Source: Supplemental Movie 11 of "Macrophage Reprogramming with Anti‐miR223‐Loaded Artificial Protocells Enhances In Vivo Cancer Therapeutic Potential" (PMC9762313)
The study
The authors make protocells, artificial cell-like capsules about 2 µm across with a protein-polymer membrane, as carriers of an inhibitor of the microRNA miR223. They test them with immune cells in zebrafish and with human macrophages in culture.

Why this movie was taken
It is part of the cell-culture work with primary human macrophages, grown from donor blood monocytes with M-CSF for 7 days. The macrophage (red) is stained with CellTracker red CMTPX, a whole-cell dye. The protocell (green) is labelled with FITC and carries no anti-miR223 cargo. Filming was 2 h after protocells were added to the culture, by confocal microscopy with a 40x oil lens at 37 °C. What is shown is an Imaris 3D surface reconstruction on a grey background, a single panel, not the raw fluorescence. The printed clock runs from 00:00 to 08:00 min. The end of the movie is a rotation of the rendered view, so turning there is not cell movement. No scale bar is visible in the first and last frames.

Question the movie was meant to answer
How do a human macrophage and a protocell behave relative to each other over these minutes, and where is the protocell with respect to the cell through time?

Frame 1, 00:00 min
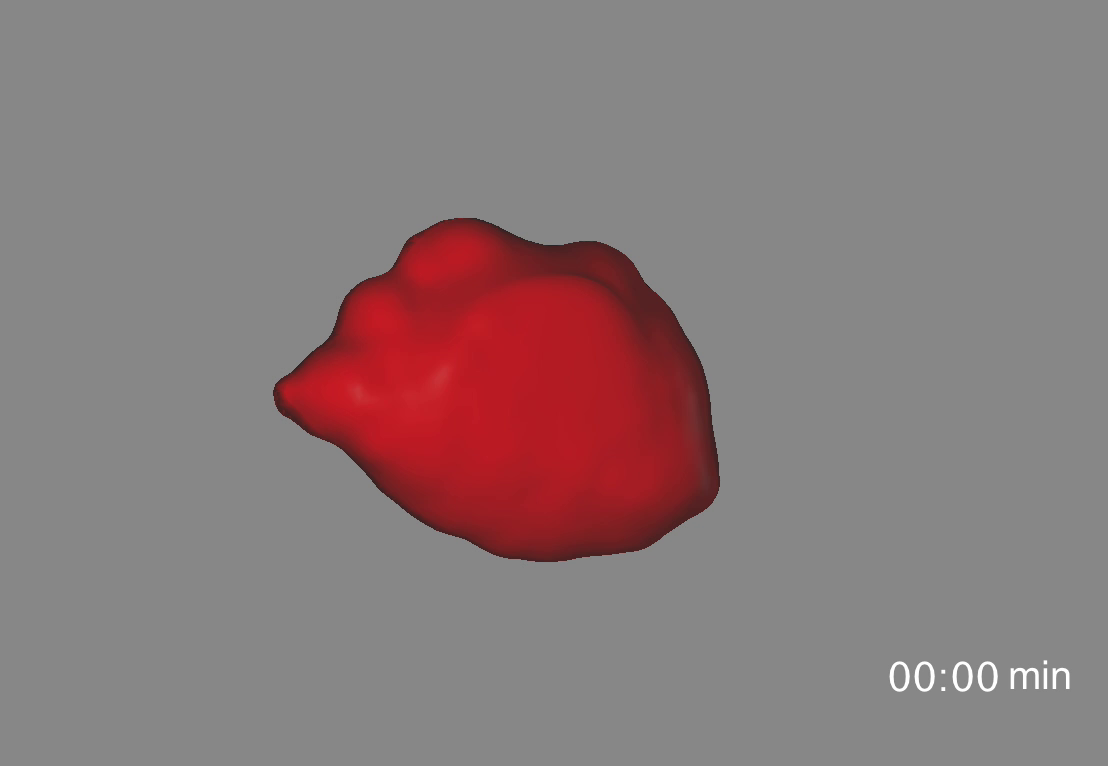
A human macrophage, matured from a blood monocyte by M-CSF, is a professional phagocyte: its surface receptors bind a particle, actin pushes membrane up around it, and the closed cup becomes a phagosome that is normally acidified and fused with lysosomes. A protocell of about 2 µm, with its protein-polymer membrane, is well within the size range macrophages take up this way. That matters here because a miR223 inhibitor must first get into the cell and then escape the phagosome to reach its target in the cytosol. This protocell is empty, so the movie can probe contact and uptake but not the drug's effect.

At this moment the macrophage is polarised and probably active at its edge: CellTracker outlines a broad cell body tapering to one pointed process, with several rounded lobes along one margin that could be ruffles or blunt pseudopods. One still cannot show whether they are extending or retracting, and surface rendering smooths away fine filopodia. No FITC protocell is visible. Because the cell surface is drawn translucent, a protocell held inside the cell or lying behind it should show through dimmed, so after two hours together this macrophage probably holds none bright enough to be rendered; any nearby one lies out of view.

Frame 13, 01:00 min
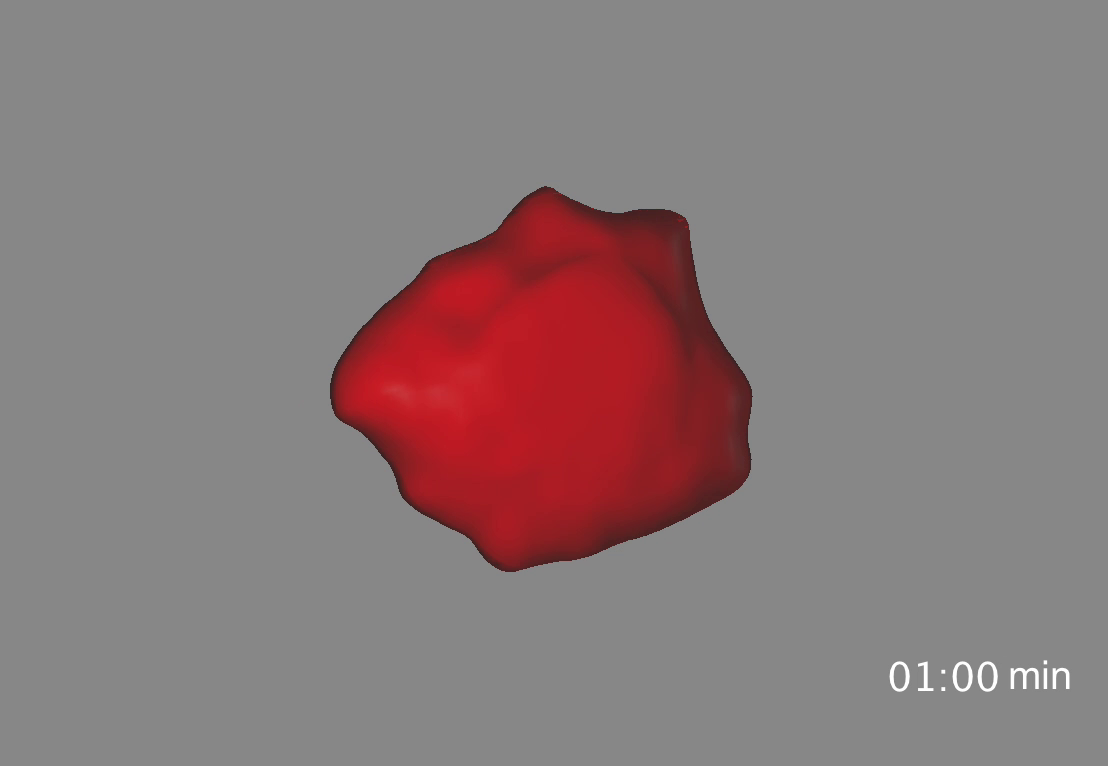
The macrophage is remodelling its edge from one 30 s sample to the next, which shows that its lobes are active: it withdraws one process while pushing out others. The pointed process shortens in two similar steps, by roughly an eighth of the cell's length, and ends blunt. Meanwhile the opposite margin sharpens into corners by 00:30, and a new lobe appears on the lower flank by 01:00. This pace fits actin turnover, probably Arp2/3-driven ruffling where membrane advances and myosin II contraction where the process pulls back, though neither is labelled.

The thick central dome moves much less than the edge, so the cell is reshaping more than migrating. I would now soften "polarised", because its protrusions point several ways, as in a macrophage sampling its surroundings.

The FITC protocell is still not visible through the translucent cell surface, and no cup forms. Ruffling alone does not show uptake, and nothing yet suggests that a protocell is inside or behind this cell.

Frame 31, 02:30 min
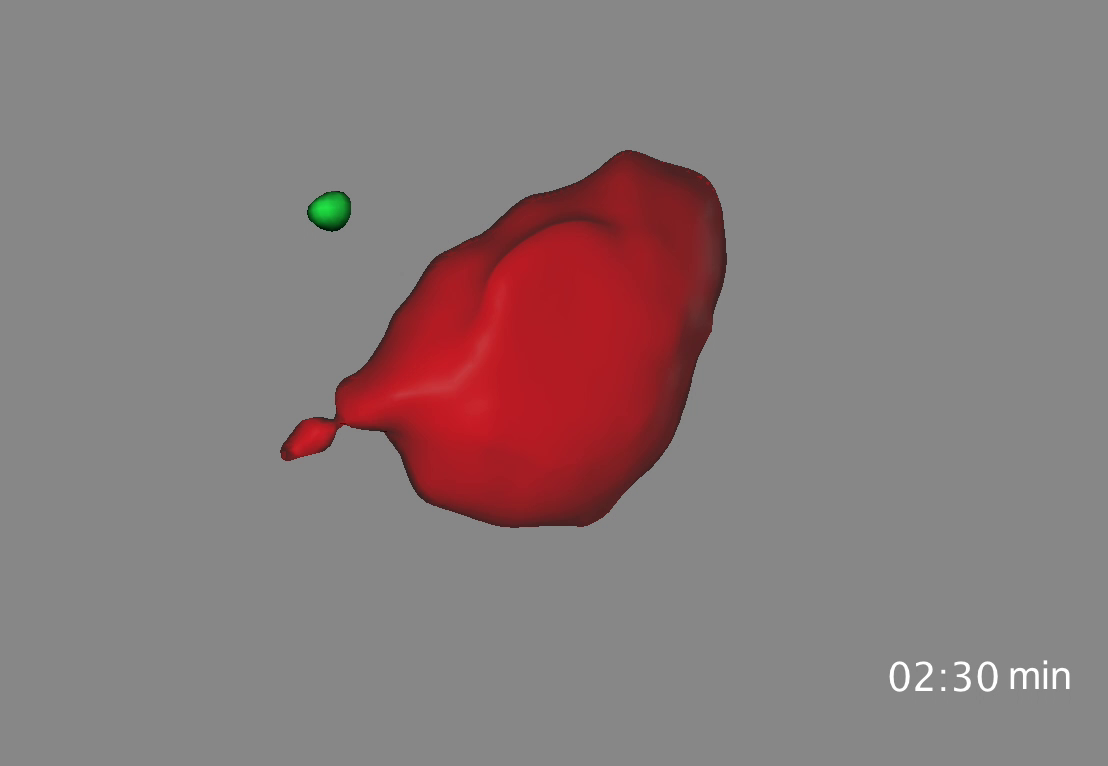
The macrophage and the FITC protocell are now seen as separate bodies. The protocell is first visible at 02:00, and at 02:30 it lies free, about two of its own diameters from the nearest cell edge, having shifted by about one diameter and farther away. It most likely drifted or settled into the imaged volume, since Brownian motion alone can carry a 2 µm particle several micrometres in 30 s. Release from the cell is unlikely: no FITC showed through the translucent cell before 02:00, although an exit between two 30 s samples would be missed.

By 01:30 the macrophage had extended a new process near where the old one had shortened, now a thin neck with a bulbous tip, while its opposite corner pulled in. The tip then holds its place as the neck thickens and thins, suggesting an anchored, actin-supported probe, though part of the thinning may be surface thresholding. It does not point at the protocell, and no contact or cup is visible, so directed capture is unsupported.

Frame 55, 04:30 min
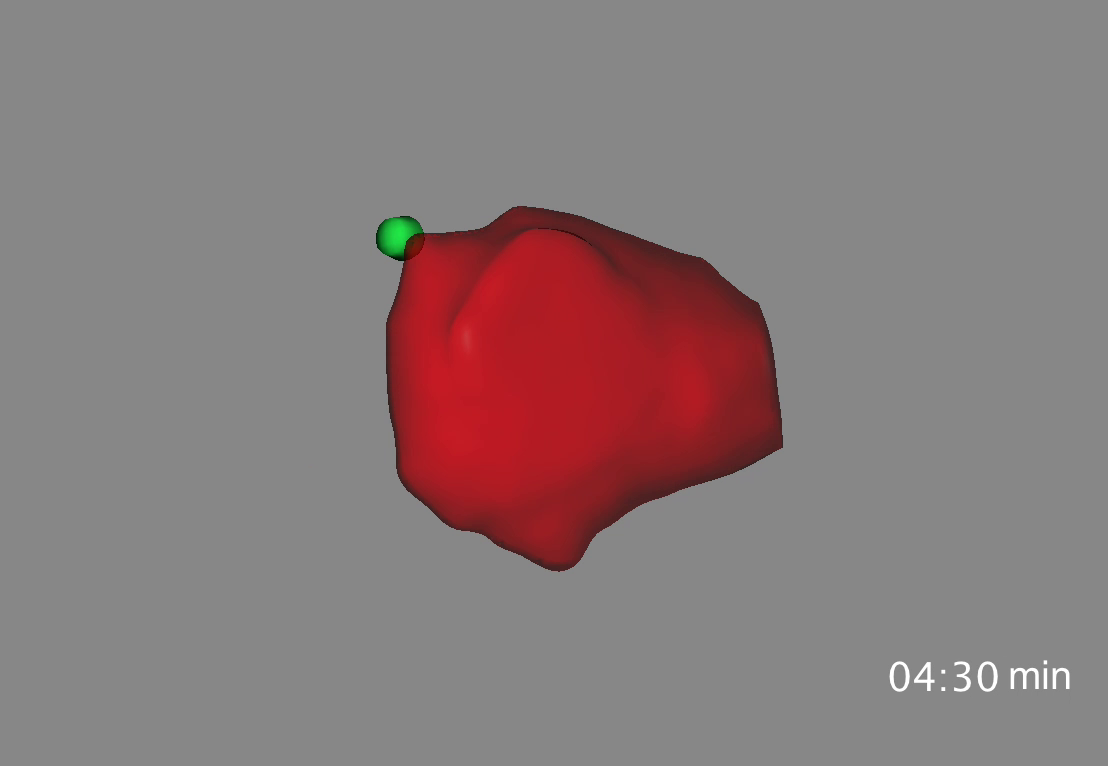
The macrophage and protocell have gone from separate to touching or overlapping, and the protocell did most of the approaching. It comes to within half its diameter of the flank by 03:00 and reaches it by 03:30, with no pseudopod seen reaching out to fetch it, so diffusion or flow probably brought it in; with 30 s between samples a brief reach could be missed. Its rendered diameter nearly halves at 03:30 while it is still outside, then recovers, so size here depends on depth or thresholding. By 04:00 the macrophage has drawn its long process into the body and its flank has bulged beside the protocell. About half of the protocell is overlapped there and strongly darkened along the cell's outline, as if seen through both cell surfaces, so it probably lies behind the margin, not in it. By 04:30 it is mostly clear again, at the tip of a new corner of membrane. Their shared outward shift suggests receptor-mediated adhesion, with local actin protrusion, but chance overlap in depth remains possible. No closed cup is seen, so this is contact, not proven uptake.

Elsewhere the cell pushes out a lower lobe and spreads on the far side, where the straight edge is probably the limit of the imaged volume.

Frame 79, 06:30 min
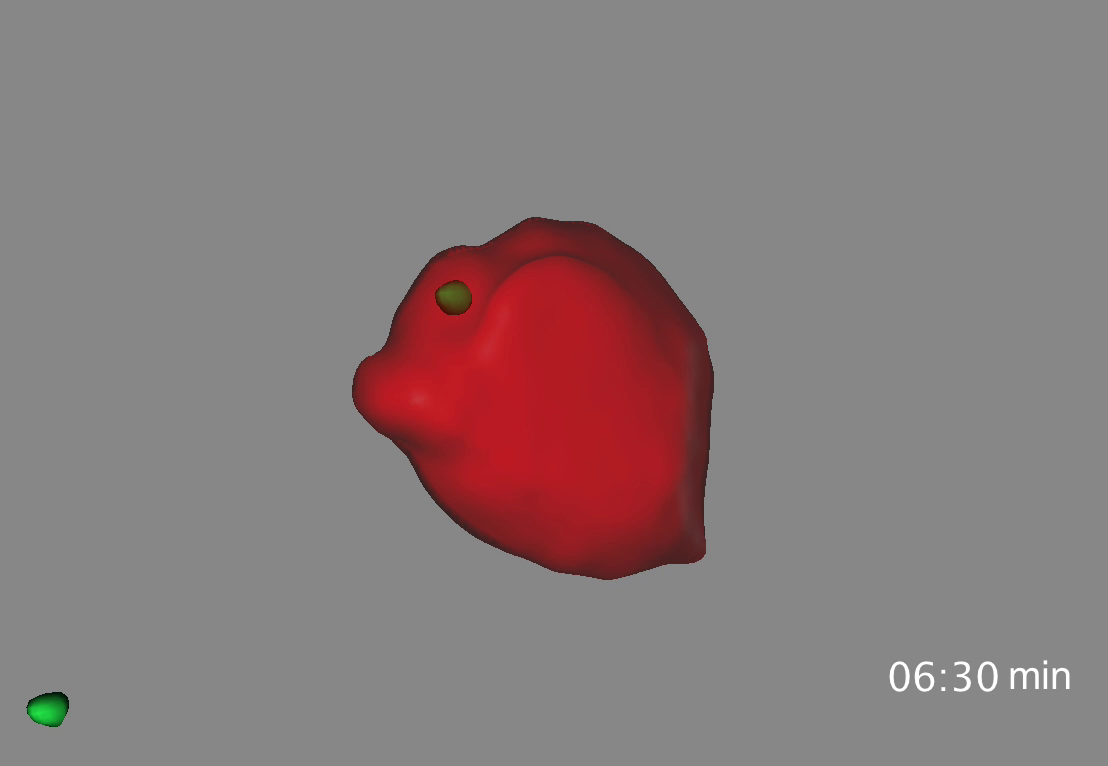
The macrophage now appears to engulf the protocell, over about 90 s. At 05:00 the protocell still sits at the tip of the membrane corner, about a third of it covered. The cell surface covers about two-thirds at 05:30, leaving an outward-facing cap exposed, and all but about a sixth at 06:00, as expected of a phagocytic cup not yet closed. From 05:00 the exposed cap ends in a curved line that increasingly runs inside the cell's outline, where the two surfaces cut through each other, and the covered part is dimmed only by about half. A body lying behind the cell would be exposed only beyond the outline and dimmed more, so the protocell is entering the corner. By 06:30 it is fully covered and has moved nearly two diameters, to lie farther in, while the corner has rounded off. This joint retreat fits cup closure, with actin flow and myosin contraction probably drawing the particle inward. Its smaller rendered size may be thresholding, so I would not infer FITC quenching by acid.

The macrophage meanwhile withdraws its far side and, by 06:30, pushes out a blunt lobe near the uptake site. A second FITC body, visible from 05:30, stays free at a distance, and that lobe does not reach it.

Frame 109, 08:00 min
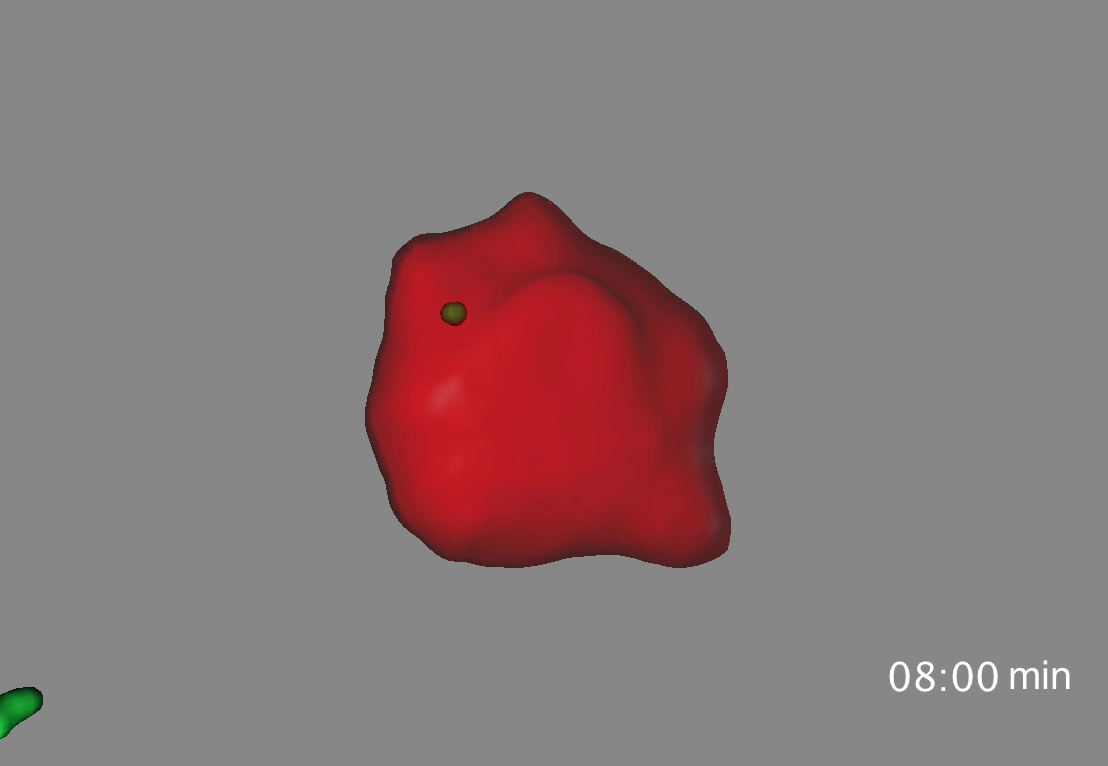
The macrophage now keeps the protocell within its outline while its edge goes on remodelling, as expected of a newly internalised particle. The blunt lobe near the uptake site shrinks by 07:00 and is gone by 07:30, yet the protocell barely shifts and stays beside the thick central dome, which probably holds the nucleus. In other macrophages, phagosomes of about 2 µm travel toward the nucleus with frequent extended pauses (PMC5719076); no such run is seen here. The protocell stays dimmed by only about half, which favours a place inside over one behind the cell, though a side view is still needed.

The protocell's rendered diameter falls only slightly to 07:30, then drops by about a quarter by 08:00. Digestion is unlikely to be that fast. It was drawn equally small at 03:30, while still outside the cell, so thresholding or a change in depth is enough to explain this; acid quenching of FITC could contribute.

The macrophage meanwhile pushes out its lower far corner, which broadens by 08:00, and raises a new peak on the upper margin. The free FITC body looks elongated from 07:00, perhaps a deformed protocell or two stuck together, and drifts to the edge of the view without contact.

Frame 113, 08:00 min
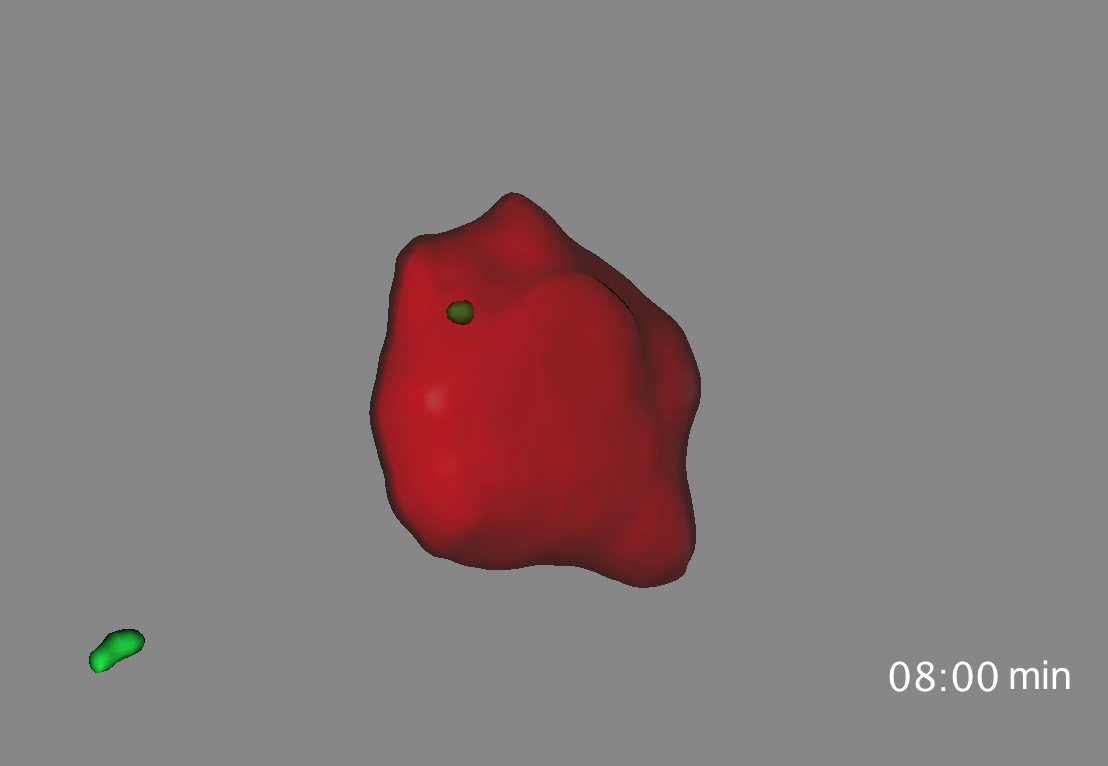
The macrophage and both FITC bodies are now held at one moment: the clock stays at 08:00 while the view begins to turn, so the cell's apparent narrowing is not contraction and no new behaviour can be read.

The new angle does test where the protocell sits. It stays within the macrophage's outline, beside the dome, and keeps nearly the same distance from the adjacent margin. A particle well above or below the cell should slide visibly against it, so this modestly favours a place within or closely applied to the cell, as expected if the phagocytic cup has closed. The turn is still small, though, and cannot separate a phagosome from a protocell stuck to the underside.

The free FITC body, cut by the edge of the view before, now appears whole. It looks two-lobed, which makes two adhering protocells somewhat more plausible, and it clearly remains apart from the cell.

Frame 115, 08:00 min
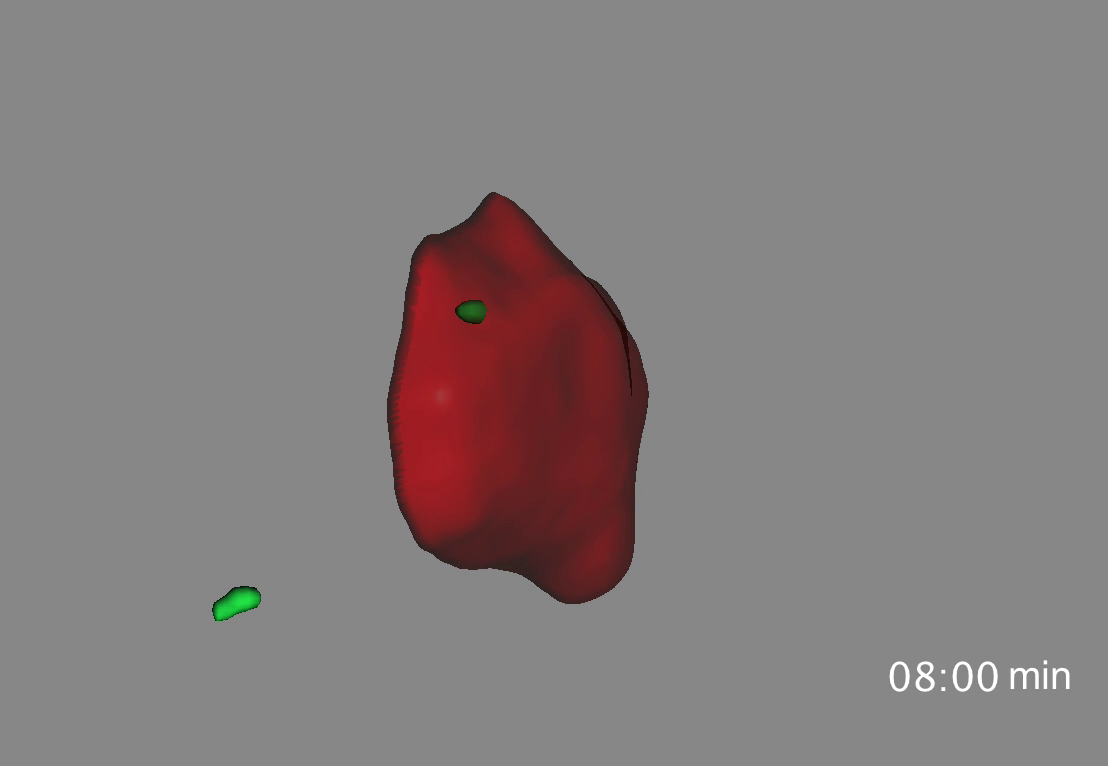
The macrophage and protocells are still held at 08:00 while the view turns further, so the cell's narrowing and the free FITC body's apparent approach are effects of the new angle, not contraction or attraction. The useful evidence is positional. The covered protocell moves together with the cell, staying beside the dome and only slightly nearer the adjacent margin, which strengthens the case that it lies within the macrophage or tightly against it.

Its CellTracker tint looks weaker only because the cell surface around it has darkened with the angle. The FITC itself is no brighter, at about half the level of the free body, so a cell surface still lies in front of it and there is no sign that it breaks through. That suits a young phagosome within the cell, though it cannot show that the membrane has sealed.

The protocell looks slightly wider as the cell narrows, so it is probably longer in depth, more likely from axial blur than squeezing. The free body remains separate.

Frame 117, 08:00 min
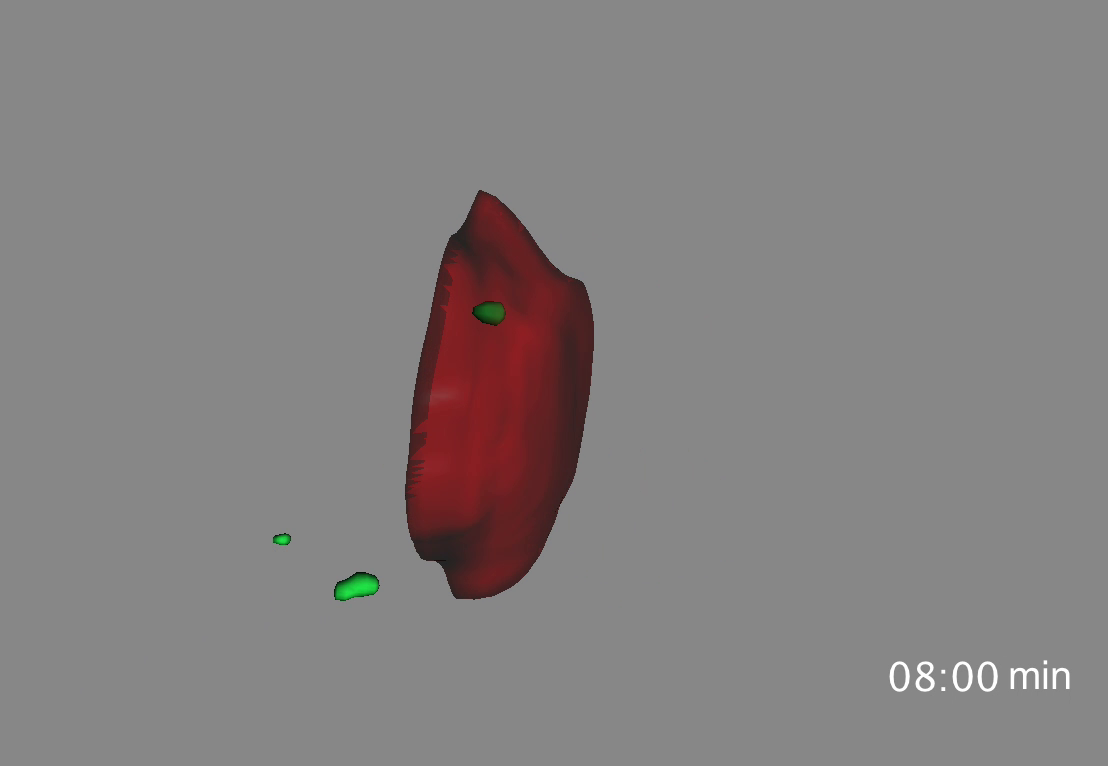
The macrophage most likely holds the protocell inside its body, and this is the strongest evidence so far. The clock is still at 08:00, so only the view changes. As the view turns toward side-on, the cell shows as a slab with one flat face, perhaps its adhesion to the coverslip or the limit of the imaged volume. This is the face that looked toward us during the time course, so the thick dome bulges away from it and had been seen through the translucent cell. The protocell stays well within this profile, roughly a third of the way across from the flat side. A particle stuck to the flat face should shift toward that edge, so adhesion there now looks less likely. The profile is set by the thick dome, however, and the cell may be thinner where the protocell lies.

The protocell's FITC is about half as bright as that of the free body, as if one cell surface lies in front of it. That fits a closed phagosome, though the view is not fully side-on and no membrane marker shows a seal.

A second, smaller free FITC body comes into view, perhaps a fragment or a partly imaged protocell. Both remain separate from the cell, and their apparent approach comes from the rotation.

